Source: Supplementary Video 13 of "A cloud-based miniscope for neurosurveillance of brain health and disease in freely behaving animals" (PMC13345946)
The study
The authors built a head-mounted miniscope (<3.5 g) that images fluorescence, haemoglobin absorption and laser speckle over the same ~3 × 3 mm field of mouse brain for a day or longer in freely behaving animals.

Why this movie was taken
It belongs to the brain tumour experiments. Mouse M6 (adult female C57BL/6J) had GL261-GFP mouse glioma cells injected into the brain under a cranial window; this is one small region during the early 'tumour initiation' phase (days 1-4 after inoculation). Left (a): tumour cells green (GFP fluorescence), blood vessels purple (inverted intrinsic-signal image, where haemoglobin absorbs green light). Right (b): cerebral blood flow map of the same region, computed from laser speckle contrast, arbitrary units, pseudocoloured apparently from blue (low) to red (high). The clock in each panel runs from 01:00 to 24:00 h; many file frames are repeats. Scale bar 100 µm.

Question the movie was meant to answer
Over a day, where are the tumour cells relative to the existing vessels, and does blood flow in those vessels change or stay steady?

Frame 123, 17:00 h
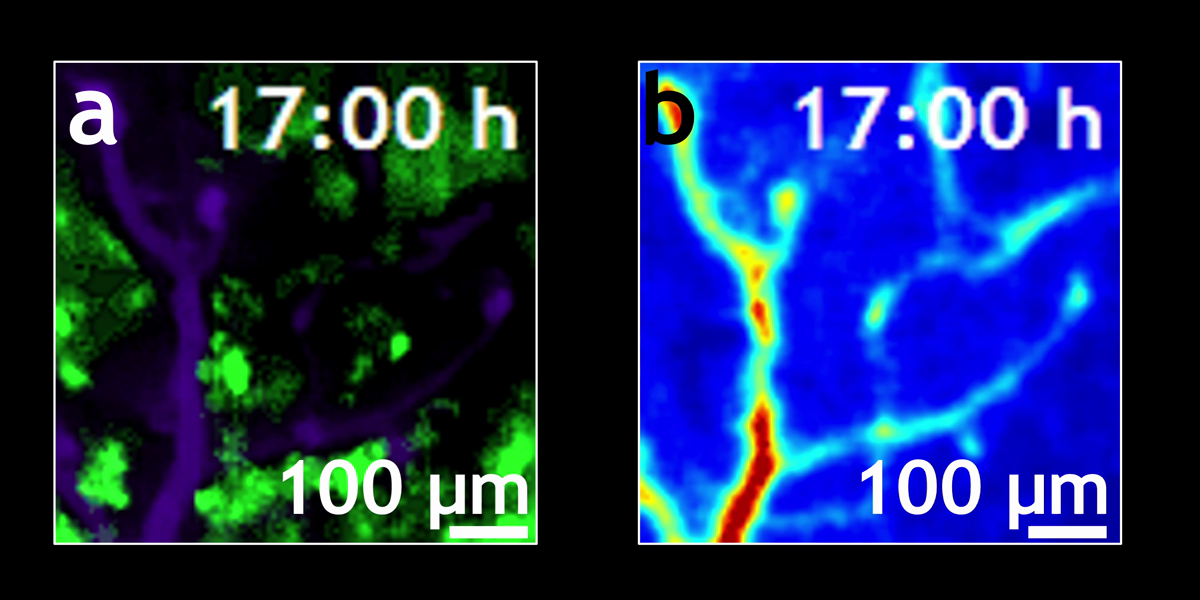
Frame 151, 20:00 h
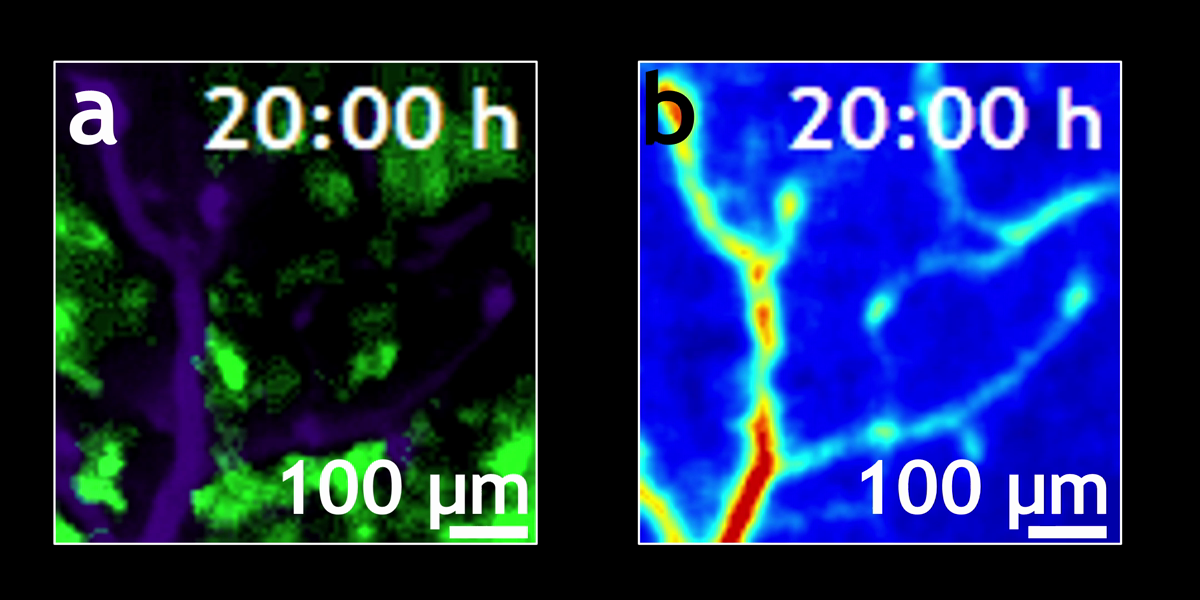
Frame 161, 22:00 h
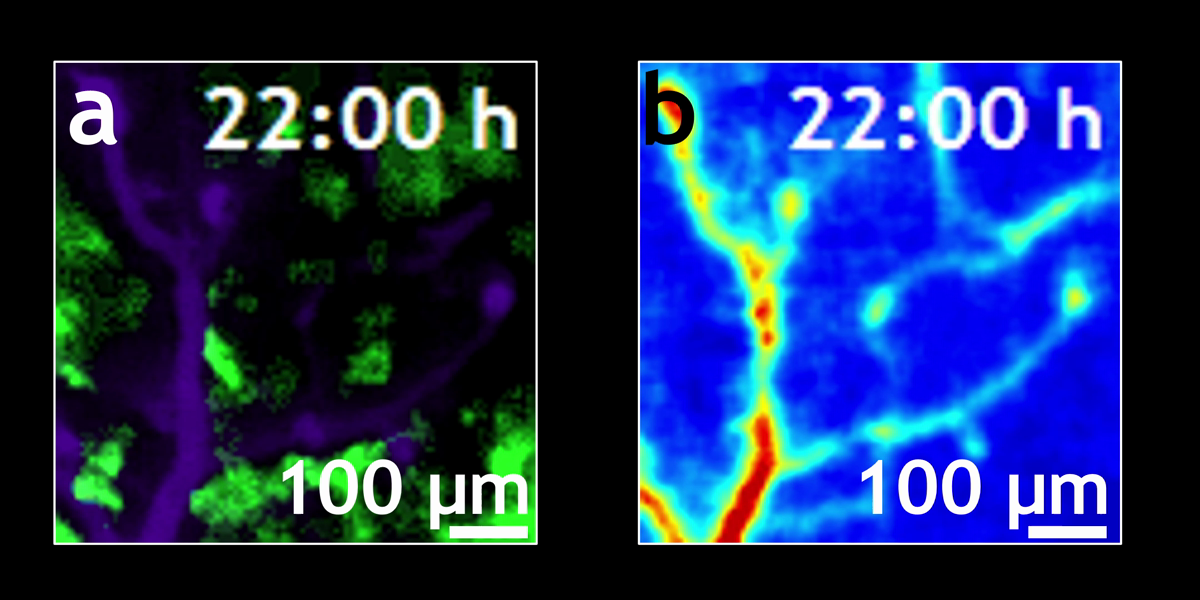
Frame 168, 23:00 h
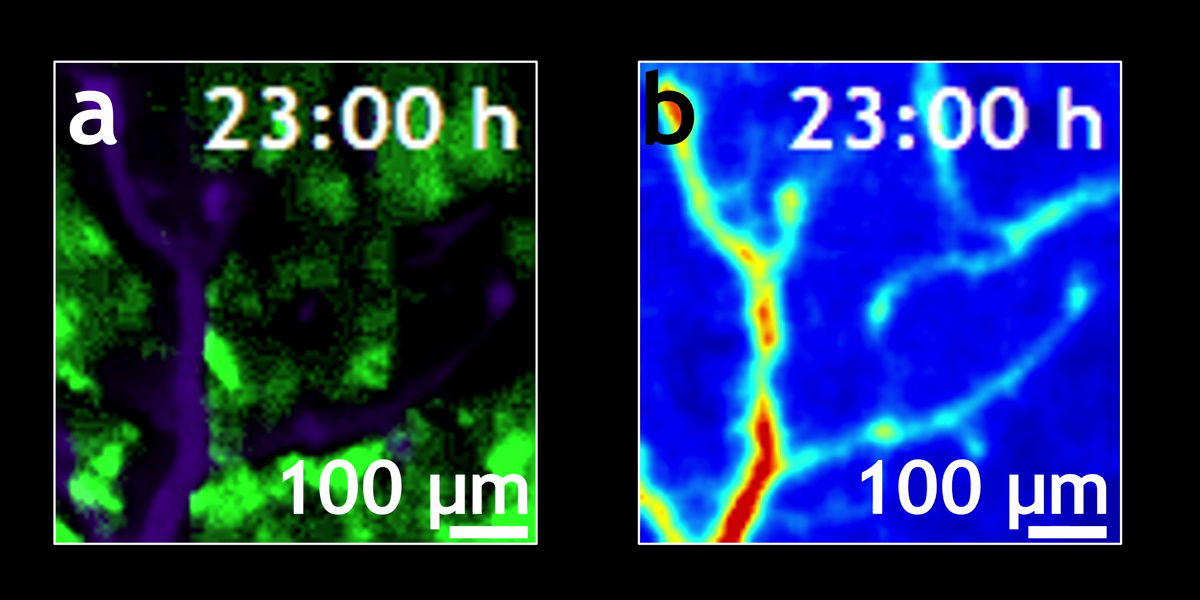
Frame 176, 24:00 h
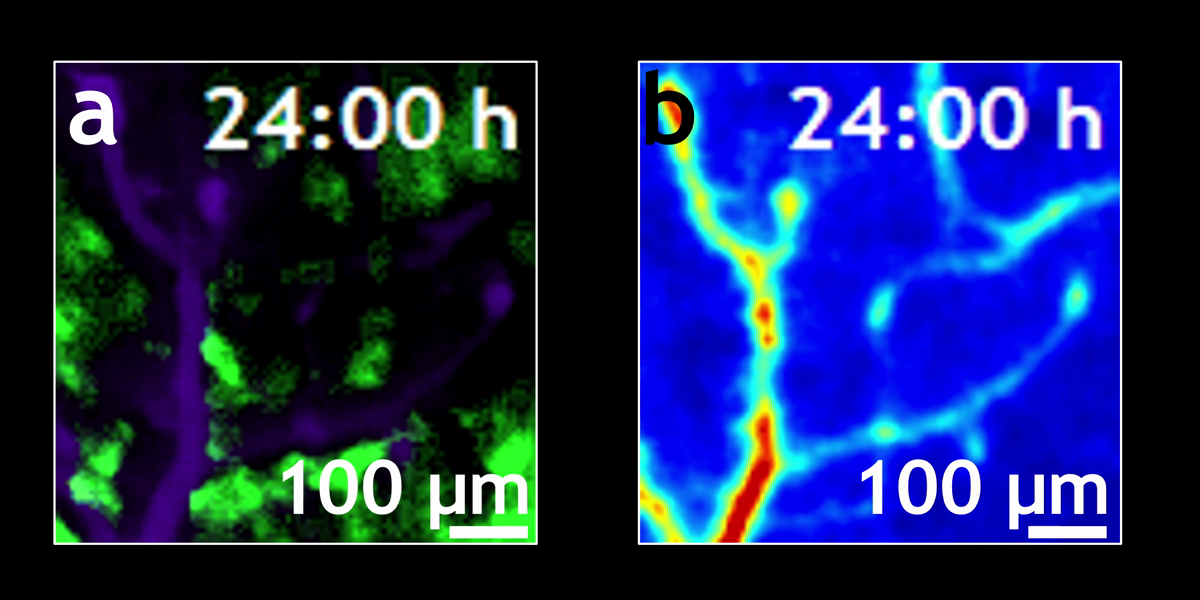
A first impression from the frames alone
A small glioma body leaves its clump, passes across the trunk and reappears at the far edge. Seen: a lobe faces the trunk at 16:00-17:00, a nearly detached patch lies over the vessel at 18:00-20:00, a sliver remains at 21:00, nothing shows at 22:00, and a patch at the far edge appears at 23:00 and persists at 24:00. Notes from the same mouse's wide-field fluorescence report a continuous body. Trunk width and flow do not visibly change. Inference: cells crawl across a surface vessel, above or below it, in several hours. Crossing and lodging by a vessel are different behaviours, and the parent clump stays against the near edge while the released body goes on, so both may occur in one clump.

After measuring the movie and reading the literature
Glioma body creeps onto a brain surface vessel
In one mouse, one small glowing tumour body moved over about nine hours from beside a brain surface vessel onto or under it, with its front reaching the far edge; its apparent vanishing and reappearance is probably a display effect, because another movie of the same hours shows it continuously, and it had not fully crossed by the end.

One small fluorescent tumour body in one mouse moves from beside a brain surface vessel onto it, but it does not complete a crossing. None of 33 bodies tracked from 16 to 24 h, this one included, left a vessel on the far side. Its depth could not be measured, so whether it lies above, below or in the wall is open.

In Video 13 the sequence reported is there: lobe at 16-17 h, patch over the near side at 18-20 h, sliver at 21 h, nothing at 22 h, faint far-edge patch at 23-24 h. Green is clipped to zero and the 23 h image is globally brighter than its neighbours.

Video 14 is the useful test. Its green patterns match Video 13 in broadly the same time order, though loosely, so it very probably shows the same day. There the body does not disappear. With the shared drift removed, its leading edge advances about 35 um between 15 and 23.7 h, near 4 um/h, similarly at three thresholds. The body moved 6.4 px from 16 h on; the other tracks' median was 1.5 px and 2 of 32 moved as far. Its peak ends just past the trunk's midline.

No separate far-edge body is seen in Video 14, so the far-edge patch in Video 13 is probably the front of the same body. Fig. 6 images were divided by the intrinsic-signal images to reduce blood absorption; no such step is stated for Fig. 5p. Absorption plus clipping is thus the likeliest cause of the gap, an inference that needs raw fluorescence. A rebuilt uncorrected signal leans weakly towards a body beneath the vessel.

Several results go against a clean release. The parent clump's upper end moves in step with the body after 16 h. A dim source already lay in the trunk at 12-14.5 h. About half the displacement runs along the trunk. Stretching of the clump describes these hours about as well.

Trunk width is steady, and flow at this row falls no more than elsewhere.

The paper prints the region in Fig. 5p, but no retrieved passage reports crossing; supplementary histology and timeline do not address it. Movement towards and along vessels at 2-6 um/h is known. What remains is one incomplete sideways passage and a caution that blood may make a moving cell seem to vanish.

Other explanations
1. The whole clump stretches or shifts, with no release. For: upper end and body move together, separation about 10 px at 16 and 24 h. Against: lower end stays, a dark valley persists between them. About 0.35 as the better description of 16-24 h; it still puts tumour material on the vessel.
2. A separate faint source under the trunk brightens and is mistaken for the lobe. For: dim peak at (141,239) at 12-14.5 h (height 29 falling to 15), and the peak jumps from 141-142 to 143-144 at 15-16 h. Against: the edge then shifts 7 px, which a fixed source would not do. About 0.2; a mixture is possible.
3. Drift or parallax between channels. For: about 9 px raw drift. Against: other tracks' median displacement is 1.5 px against 6.4. About 0.1.
4. Artefact of dividing by the intrinsic-signal image. For: division amplifies anything over a vessel. Against: other trunk rows gain much less, and undoing the division gives a similar edge path, 143.6 to 136.3, though less smooth. About 0.07.
5. Cell inside the lumen (the paper's 'intravasation'). Against: hours of slow movement without local change of flow or width; not excluded at about 7 um wide-field resolution. About 0.05.
6. GFP-laden phagocyte instead of a glioma cell: untestable here. About 0.1.

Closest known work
Nearest: PMC7012982 (opened, passages), review of intravital vessel co-option: GL261 cells use vessels to spread, patient-derived cells move towards then along vessels, preclinical speeds 2-6 um/h. Same line and speed; what is left is the sideways path over or under a surface trunk, seen once and incomplete. 
PMC13345946 (source, opened by passages): same mouse and images; co-option and intravasation reported, crossing not found. 
PMC11387418 (opened, passages): three-photon; cell bodies translocate towards a vessel to which they attach; corpus callosum, not a surface trunk. 
PMC4924994 (opened, passages): two-photon migration of mouse glioma stem-like cells along vessels, with depth. 
PMC4822155 (opened, passages): melanoma cells along outer vessel surfaces, over weeks. 
PMC6818150 (opened, passages): U251 in brain slices, with and without vessels. 
Farin 2006 and Winkler 2009 (cited in the supplement): not opened.

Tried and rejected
Phase correlation of Video 13 returned zero shift, but the region included fixed scale text, so it is not used. An unregistered kymograph misled because the trunk drifts; repeated in the vessel frame. Depth from dimming by undoing the IOS division: suggestive only, display ranges assumed. A search for other crossings found 0 of 33, with 1 of 33 going off to on a vessel; the same test classed the reported body as on the vessel from 16 h, so it is conservative and found no positive crossing to calibrate it. No local flow change beyond the general decline, with lower rows saturating the colour map. No local gap in IOS trunk darkness at the body. Video 12 inspected by eye only.

